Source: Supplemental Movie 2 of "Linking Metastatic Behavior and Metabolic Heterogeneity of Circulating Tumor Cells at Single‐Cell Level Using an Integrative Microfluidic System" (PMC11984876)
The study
The authors grow HCT116 human colon cancer spheroids on a chip, release cells from them as a model of circulating tumor cells (CTCs), test how single cells and clusters behave under flow on a layer of endothelial cells (HUVEC), and measure metabolites in the same cells by mass spectrometry.

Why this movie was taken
It is an example from the flow test of an individual CTC. CTCs were left on the HUVEC layer for 30 min, then a semi-open microfluidic chip was lowered over a chosen cell and ultrapure water was injected at 20 µL/min (simulated shear stress about 25 to 30 dyne/cm² at cell level). Single bright-field view; no fluorescence is shown. HCT116 cells average about 12 µm across. The label "Speed:3X" indicates playback at three times real speed. There is no clock or scale bar. The flow direction in the image, the spheroid layer the cell came from and any drug treatment are not stated for this movie.

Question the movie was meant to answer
How does a single CTC on an endothelial layer behave over time, in position and shape, under constant fluid shear?

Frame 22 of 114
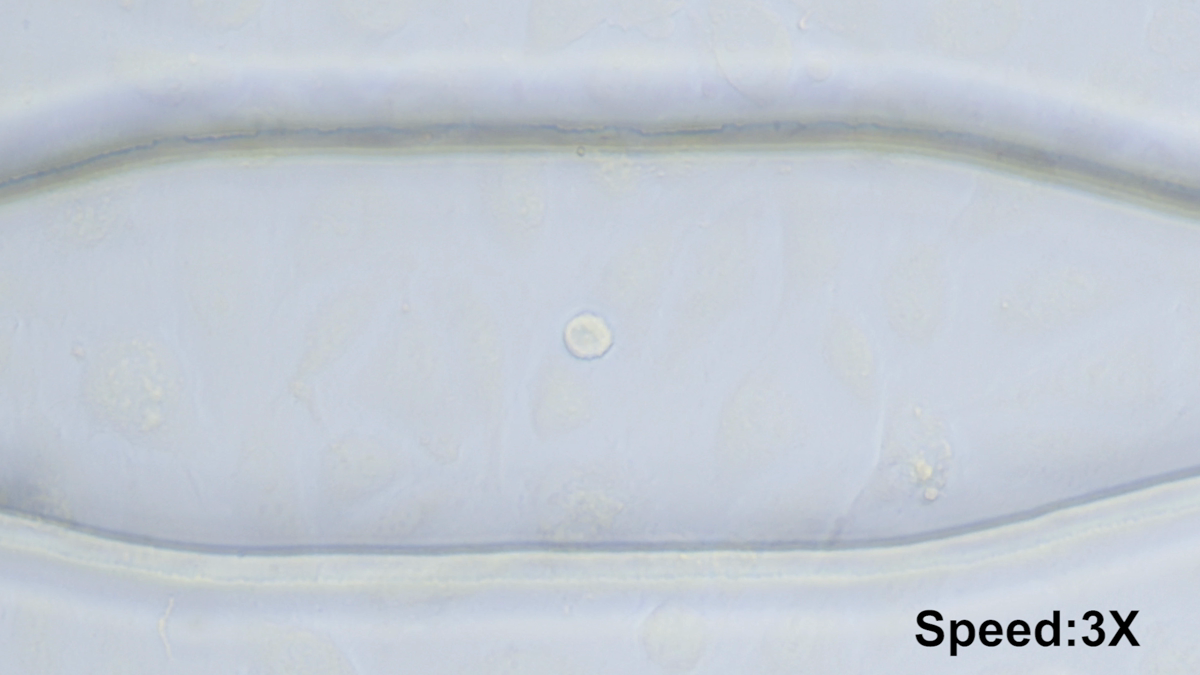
A single colon cancer cell sits on an endothelial layer, modelling a circulating tumor cell that has come to rest on a vessel wall. In bright field, the HCT116 cell stands out as a smooth, refractile, nearly circular body, while the HUVECs beneath it are so thin and spread that mainly their nuclei, granular cytoplasm and some faint borders show. The chip walls enclose this patch of cells and channel the flow over it.

In a vessel, arrest depends on adhesion outlasting drag. Selectin ligands and CD44 typically make early, reversible bonds, and integrins then strengthen the hold and link it to actin, allowing spreading. The experiment asks whether the bonds formed in 30 min can hold this cell, or whether it slides, rolls, deforms or detaches. The injected fluid is ultrapure water, so osmotic swelling could also change the cell's shape and weaken its cortex, separately from shear.

For now the tumor cell is round, with no visible protrusions, tail or blebs, so it has not spread and its cortex is probably still under even tension. Its contact with the endothelium is probably small, but this top view cannot show it. One frame cannot reveal how firmly the cell is attached or whether flow has begun.

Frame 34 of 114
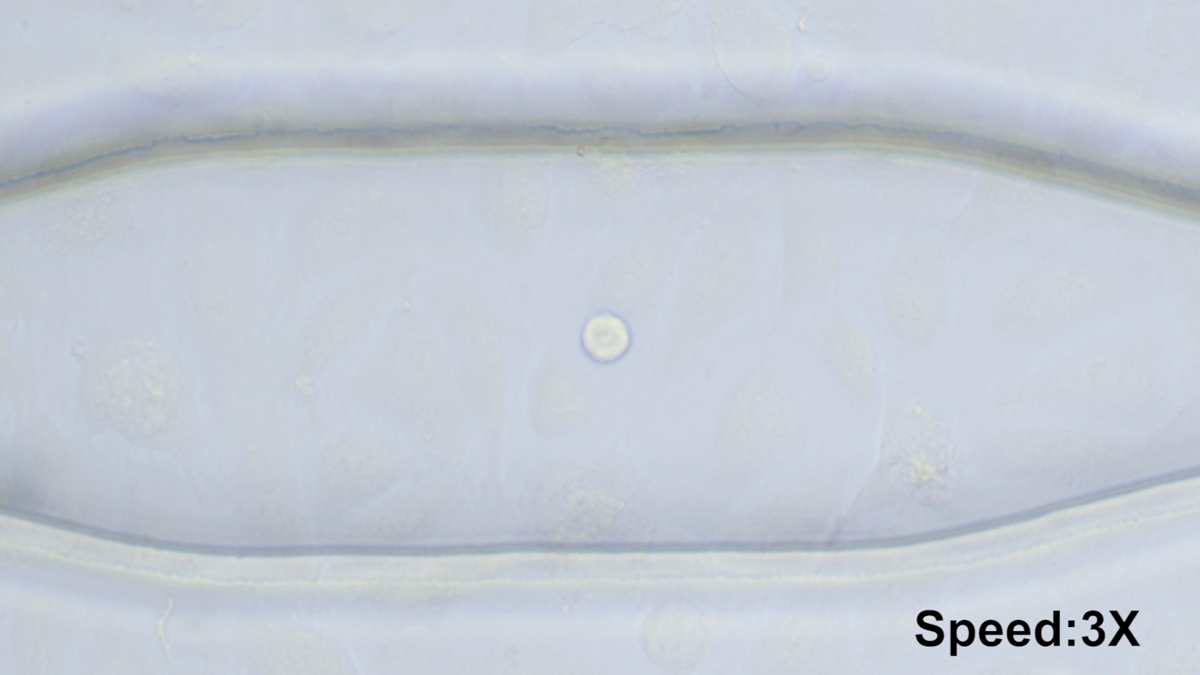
The tumor cell has begun to give way without letting go. It creeps about 0.4 of its own diameter along the channel, roughly 5 µm if it is of average size, while the HUVEC nuclei and borders stay in place. The cell therefore moves over the endothelium rather than with it. About two thirds of the shift comes in the first half, after which the cell slows to a creep, all in one direction, which suggests that flow is now acting.

At the stated shear, an unbound cell would probably be swept away within a fraction of a second, so this slow creep implies that bonds still hold it. Probably some rear bonds break or tethers stretch while others bear the load or form ahead. Sliding, rolling and tilting on a fixed contact cannot be separated here, and no tail is visible.

The cell stays round, with a slightly more even outline, and is only 2 to 3 percent wider. That and its stronger rim could reflect the start of osmotic swelling, but HUVEC granules also blur, so a focus change is equally possible.

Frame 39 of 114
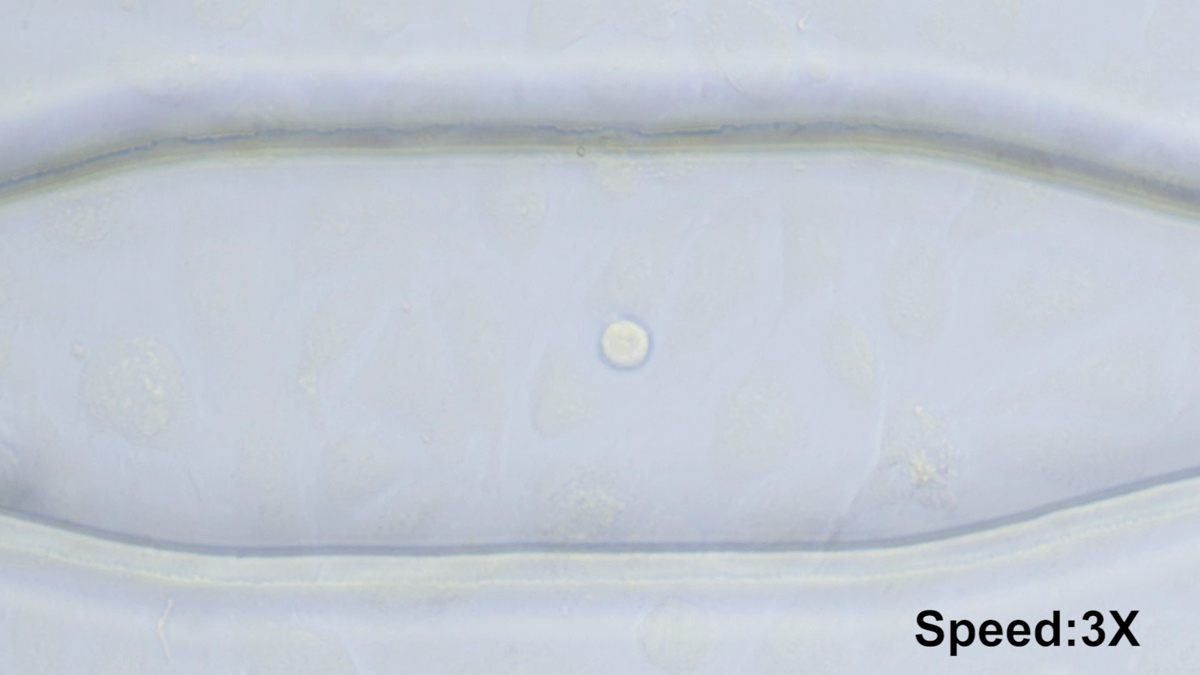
The tumor cell's hold is slipping faster: it advances nearly half its diameter, roughly 5.5 µm if it is of average size, in fewer than half as many frames as the previous, slightly shorter shift. HUVEC nuclei and borders stay put, so the endothelium is holding while the contact between the two cells yields. The cell speeds up to mid-interval and then eases a little, all downstream and slightly oblique, with no true stop.

A continuous slide that quickens without runaway fits a small number of bonds sharing the load: they probably break faster than they are replaced, yet enough remain to act as a brake. Rising flow or a less adhesive patch of endothelium could do the same.

The cell stays nearly round and is only a few percent wider, too little to call swelling. Its interior texture and small rim irregularities shift, which hints at rolling, but no mark can be followed well enough to exclude sliding. A tiny pale knob now sits on its upstream flank, perhaps a small bleb or the root of a tether.

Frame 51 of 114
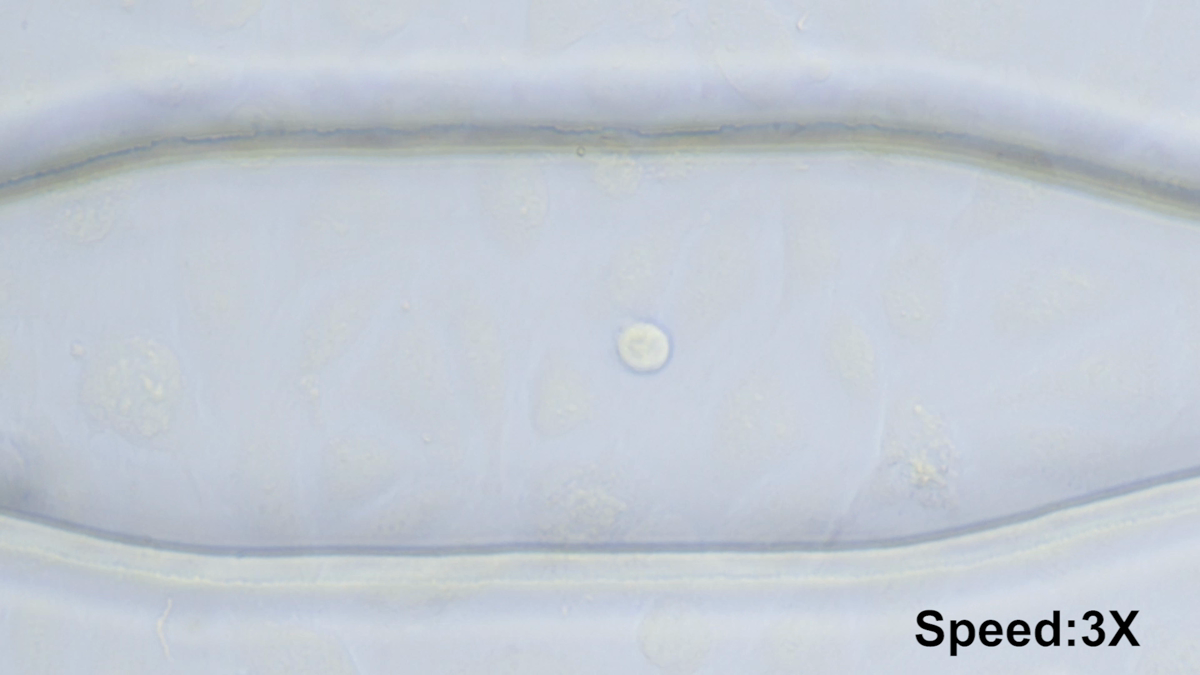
The tumor cell's hold partly recovers: it again advances about 0.4 of its starting diameter (about 5 µm if average-sized), but over more than twice as many frames as the last such shift. It slows first, then picks up speed again toward the end, still downstream and slightly oblique, while the HUVEC landmarks stay fixed. Bond loss therefore did not run away, as the previous speed-up might have suggested. New or surviving bonds probably caught the cell before being overloaded again, although a variation in flow could give the same rhythm.

The cell is now visibly swelling. It widens by about 6 to 7 percent over this interval and is 10 to 15 percent wider than at the start, probably because water enters down the osmotic gradient. In other cells, distilled water causes immediate swelling [PMC7750460]. It also becomes about a tenth longer than wide, with the long axis close to its path, as drag against a fixed contact could produce.

The pale knob on the upstream flank becomes more obvious, so a small bleb or a tether root is plausible there. The central mark fades into off-center patches, which supports some rotation without proving rolling.

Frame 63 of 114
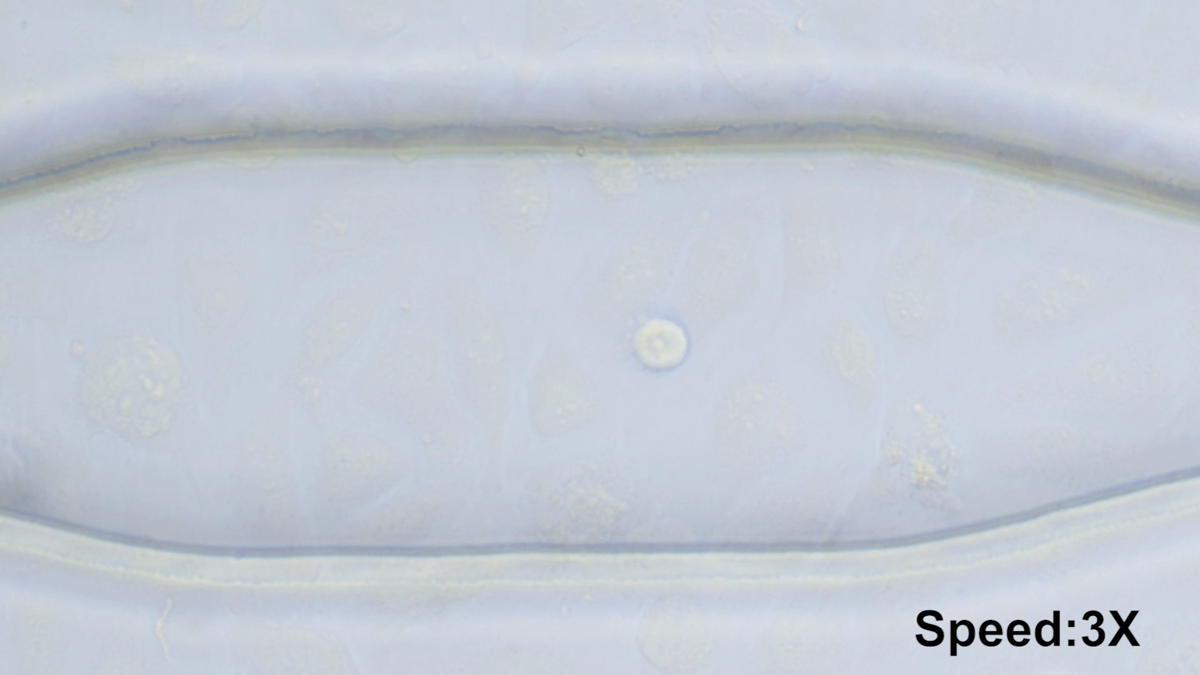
The tumor cell's hold strengthens again after another slip: the cell advances about a third of its present diameter (4 to 5 µm if it began average-sized), about two thirds of it in the first half of the interval, then slows to a creep. Because HUVEC landmarks stay fixed, the yielding still occurs at the tumor cell's contact with the endothelium. The repeated slip and catch fits ongoing bond turnover rather than progressive detachment, although uneven flow or surface texture could contribute.

The knob on the cell's upstream flank spreads into a faint, irregular fringe of small pale bodies. It could be small blebs, or membrane tethers and retraction fibers pulled from adhesion sites, which would share the load and slow the cell. HUVEC granules uncovered as the cell moves away are also possible.

The cell keeps swelling, to about 17 percent wider than at the start, and remains about a tenth longer than wide. Its long axis runs from the fringe to the opposite side, so attached membrane may be pulling on that flank, although the fringe could blur the outline. Its internal mark settles near the center.

The endothelium may be responding to the water as well: a smooth rounded outline emerges at the edge of the channel wall, probably a first HUVEC bleb.

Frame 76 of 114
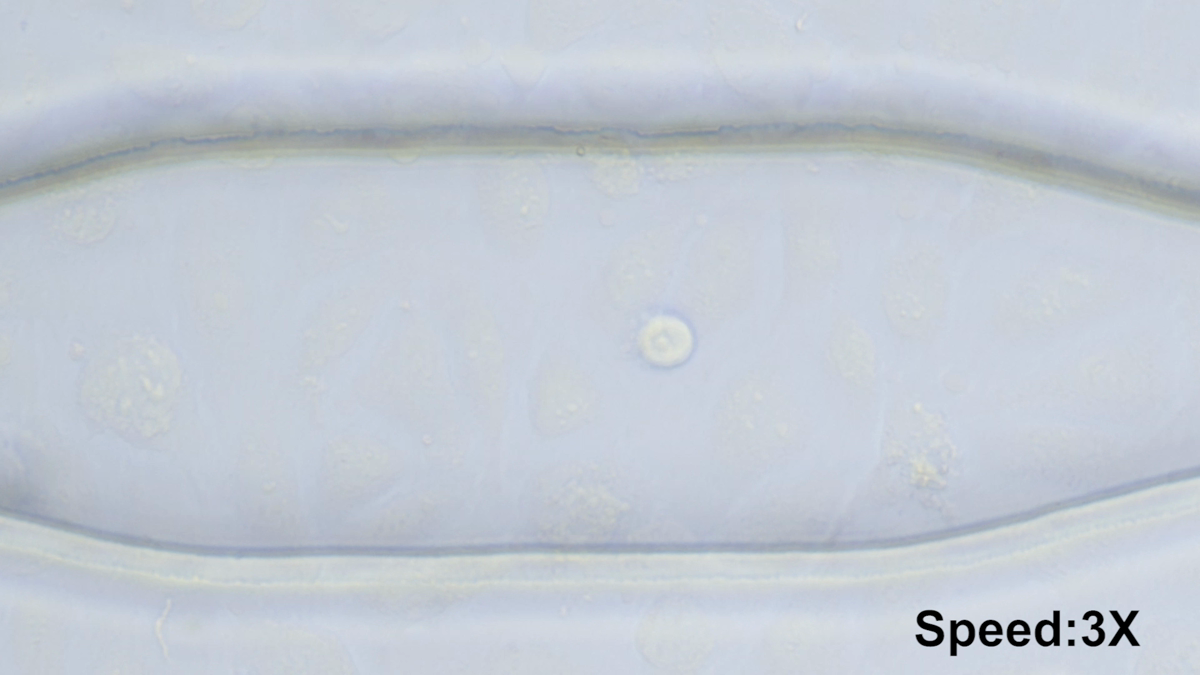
The tumor cell's hold now nearly matches the drag. It advances only about a seventh of its diameter, just under 2 µm if it began average-sized, against about a third over the previous, similar interval. It creeps gradually downstream with no clear lurch, while the HUVEC landmarks stay fixed. This extends the earlier slowing and argues against progressive detachment. Bonds are probably replaced almost as fast as they break, or a few long-lived ones carry the load; weaker flow could look the same.

The irregular fringe still borders the upstream edge and travels with the cell rather than staying on the endothelium, so it is probably attached membrane, such as short tethers or small blebs, and not uncovered HUVEC granules. Tethers would help explain the braking, but no fiber can be resolved.

The cell swells little further, but at about a fifth wider than at the start it presents more area to the flow. Its internal mark stays nearly in place, giving no new support for rolling, although a round cell's own lensing could create that mark.

The endothelium now blebs in several places. Smooth rounded bodies become distinct beside the granular HUVEC at the wall and near HUVECs farther downstream, the first about a third of the tumor cell's width. Water entering the cells probably lifts membrane off the cortex, as distilled water does in other cells [PMC7750460], though shear injury could add to it.

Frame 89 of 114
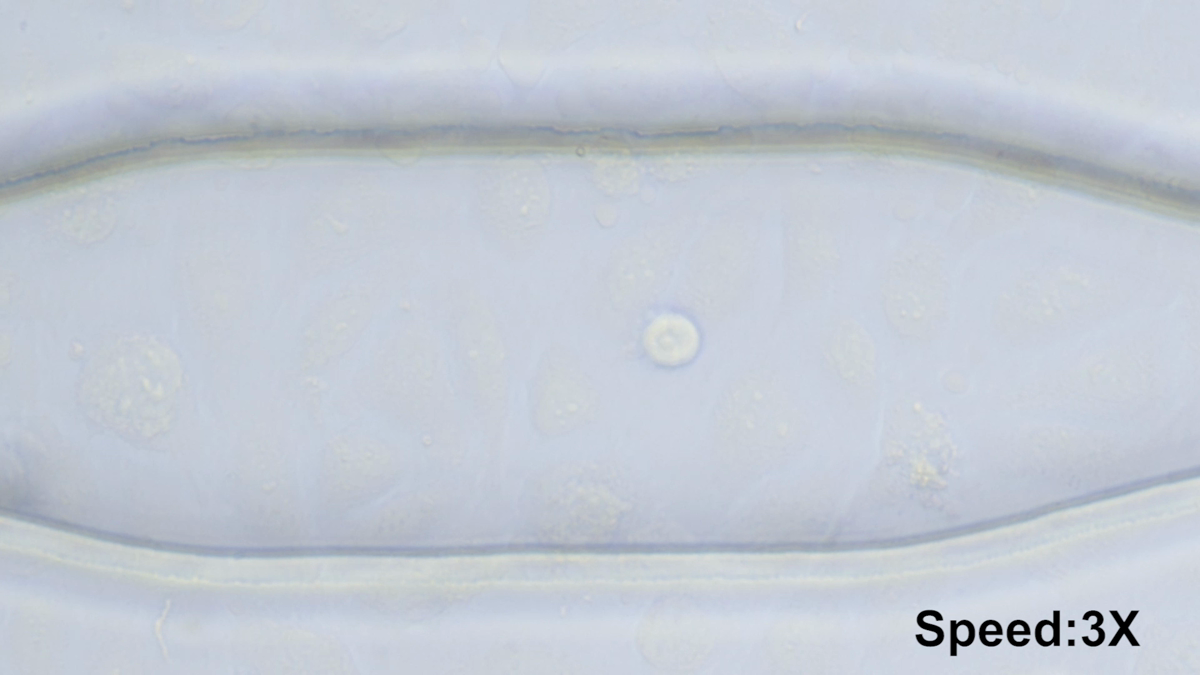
The tumor cell's hold now almost balances the drag: it advances only about a tenth of its diameter (roughly 1 µm if it began average-sized), nearly stationary at first and then creeping slightly downstream late in the interval. This continues the braking without reaching full arrest, again fitting slow bond turnover or a few long-lived bonds, unless the flow has weakened. The irregular fringe still travels on the cell's upstream edge, which keeps tethers or small blebs plausible. The internal mark also keeps its place, so no rotation is evident while the cell creeps.

The cell is swelling again by about 4 percent and is now 21 to 26 percent wider than at the start. If it is near-spherical, its volume has almost doubled. A larger cell catches more drag, so its bonds may be carrying a rising load even though it hardly moves.

The endothelium continues to bleb. The rounded body beside the granular HUVEC near the wall widens by roughly half, and a second one emerges next to it. Growth at fixed positions points to membrane separating from the cortex as cytoplasm pushes outward, rather than to an old bleb coming into focus. Hypotonic water is the likely trigger, although shear or earlier injury could contribute. Neighboring HUVECs remain in place.

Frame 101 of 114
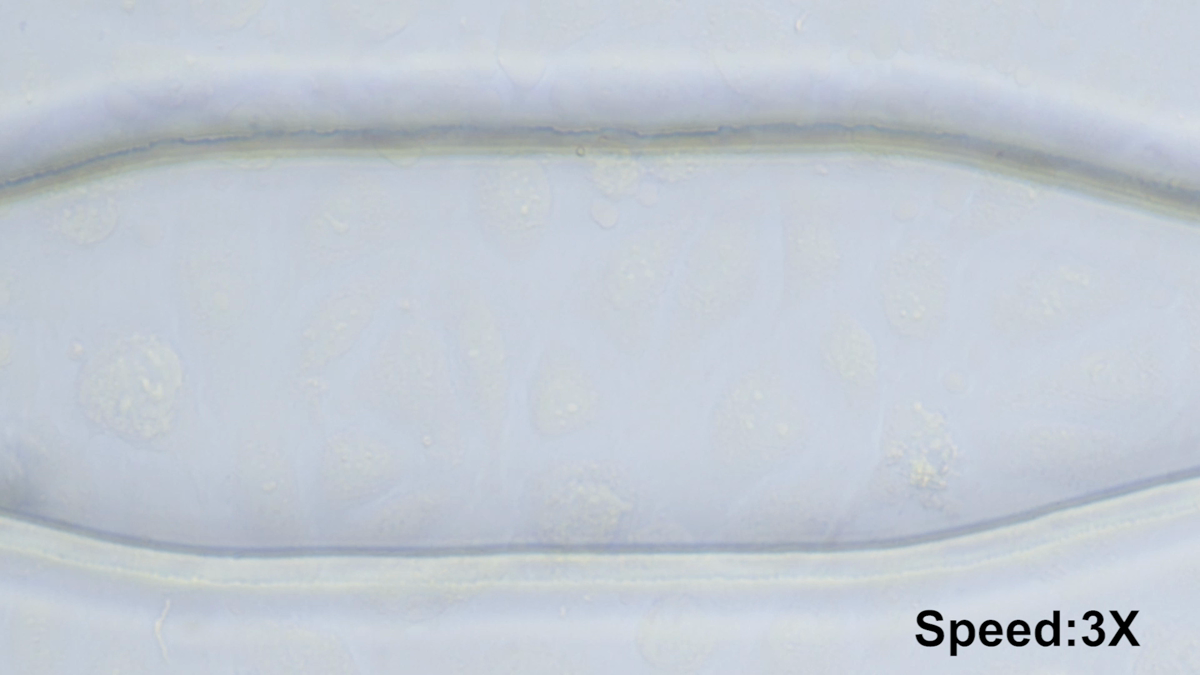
The tumor cell's hold on the endothelium fails completely. It creeps at first, then lurches by about a sixth of its diameter, and in the next distinct image it is gone from the whole visible channel, while the HUVEC landmarks stay put. This fits cooperative bond failure: each rupture loads the survivors more, until none can catch the cell. The earlier braking was therefore a temporary balance. A rise in flow could also have tipped it.

The cell was still nearly round when last seen, but about a quarter wider than at the start. That exposes roughly half again as much area to the flow, so swelling probably raised the drag on its bonds. It leaves no visible ghost, nucleus or tail, so detachment is likelier than osmotic lysis, although a ruptured cell flushed away between images cannot be excluded. Any tethers probably snapped or left with it. Ultrapure water may also have weakened adhesion by washing away calcium and magnesium: in melanoma cells on endothelium, chelating divalent cations abolished adhesion [PMC13115945]. Shear need not have acted alone.

The two HUVEC blebs beside the wall clearly enlarge, and others persist downstream. No gap opens where the tumor cell sat.

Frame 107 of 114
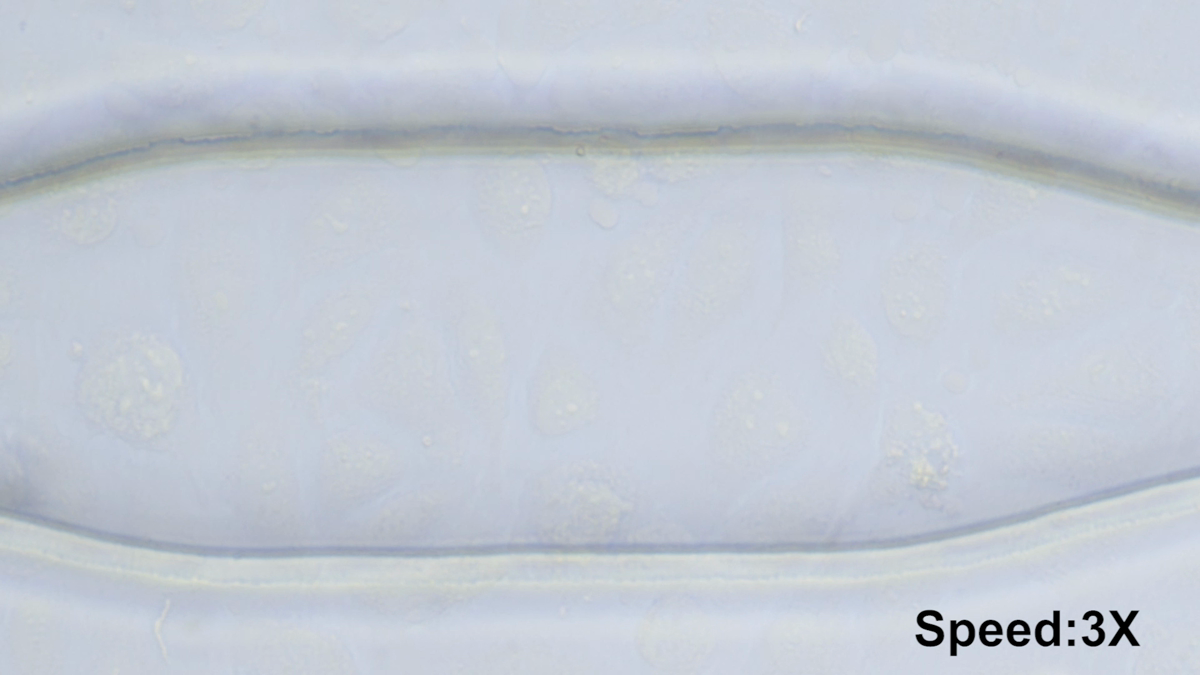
The tumor cell's detachment is final over this interval: it neither reappears nor is caught again anywhere in the visible channel, and its former site shows no remnant or gap. Once its last bonds fail, the flow probably carries a rounded cell off faster than new bonds can form, although re-arrest beyond the field cannot be excluded.

The endothelium remains in place, with HUVEC nuclei, granules and borders keeping their positions. Spread HUVECs are typically anchored by many matrix adhesions and neighbor junctions, and their flat profile catches less drag than a round cell perched on top. Their nuclei look slightly crisper at times, but this is no larger than image-quality fluctuation, so I would not read it as swelling.

The HUVEC blebs beside the wall and downstream persist without measurable growth over this short interval, which suggests a pause after their earlier enlargement, perhaps as membrane tension rises against the pressure inside. No HUVEC visibly lyses, though subtler injury would not show in bright field.

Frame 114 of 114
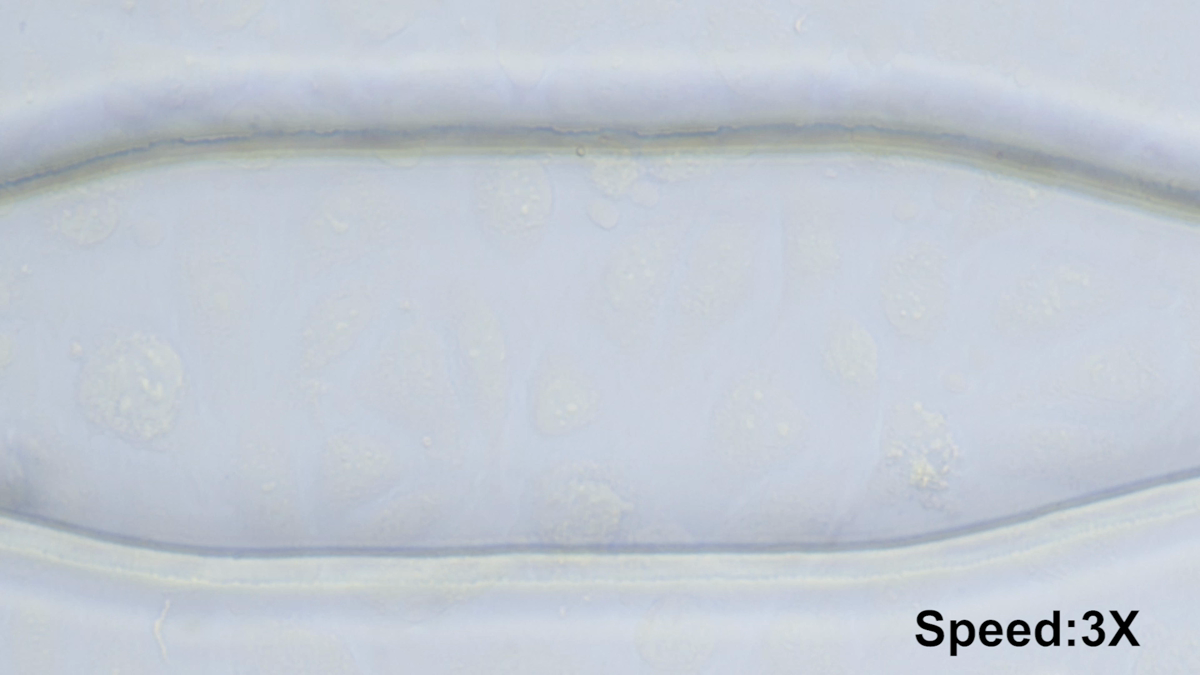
The system barely changes over this last interval: the tumor cell does not return, the HUVEC nuclei and granular cytoplasm keep their positions, and the blebs beside the wall creep outward only very slightly. The endothelium therefore shows no delayed retraction or gap where the tumor cell sat, though a bright-field view cannot exclude subtle junction or membrane damage. The persistent blebs suggest that the HUVECs have not recovered from the water, but with the tumor cell gone nothing visible confirms that flow persists.

Taken together, this tumor cell crept downstream in alternating faster and slower phases, slowed almost to a stop, and then detached between two images. It never visibly spread, which suggests that its adhesion remained weak, probably a small set of turning-over bonds or tethers rather than a mature integrin-actin attachment. It also swelled by about a quarter in width while the endothelium blebbed, so both cell types were probably taking up water. Shear probably drove the release, but the larger drag on a swollen cell and the dilution of calcium and magnesium could have helped, and this movie cannot separate them.

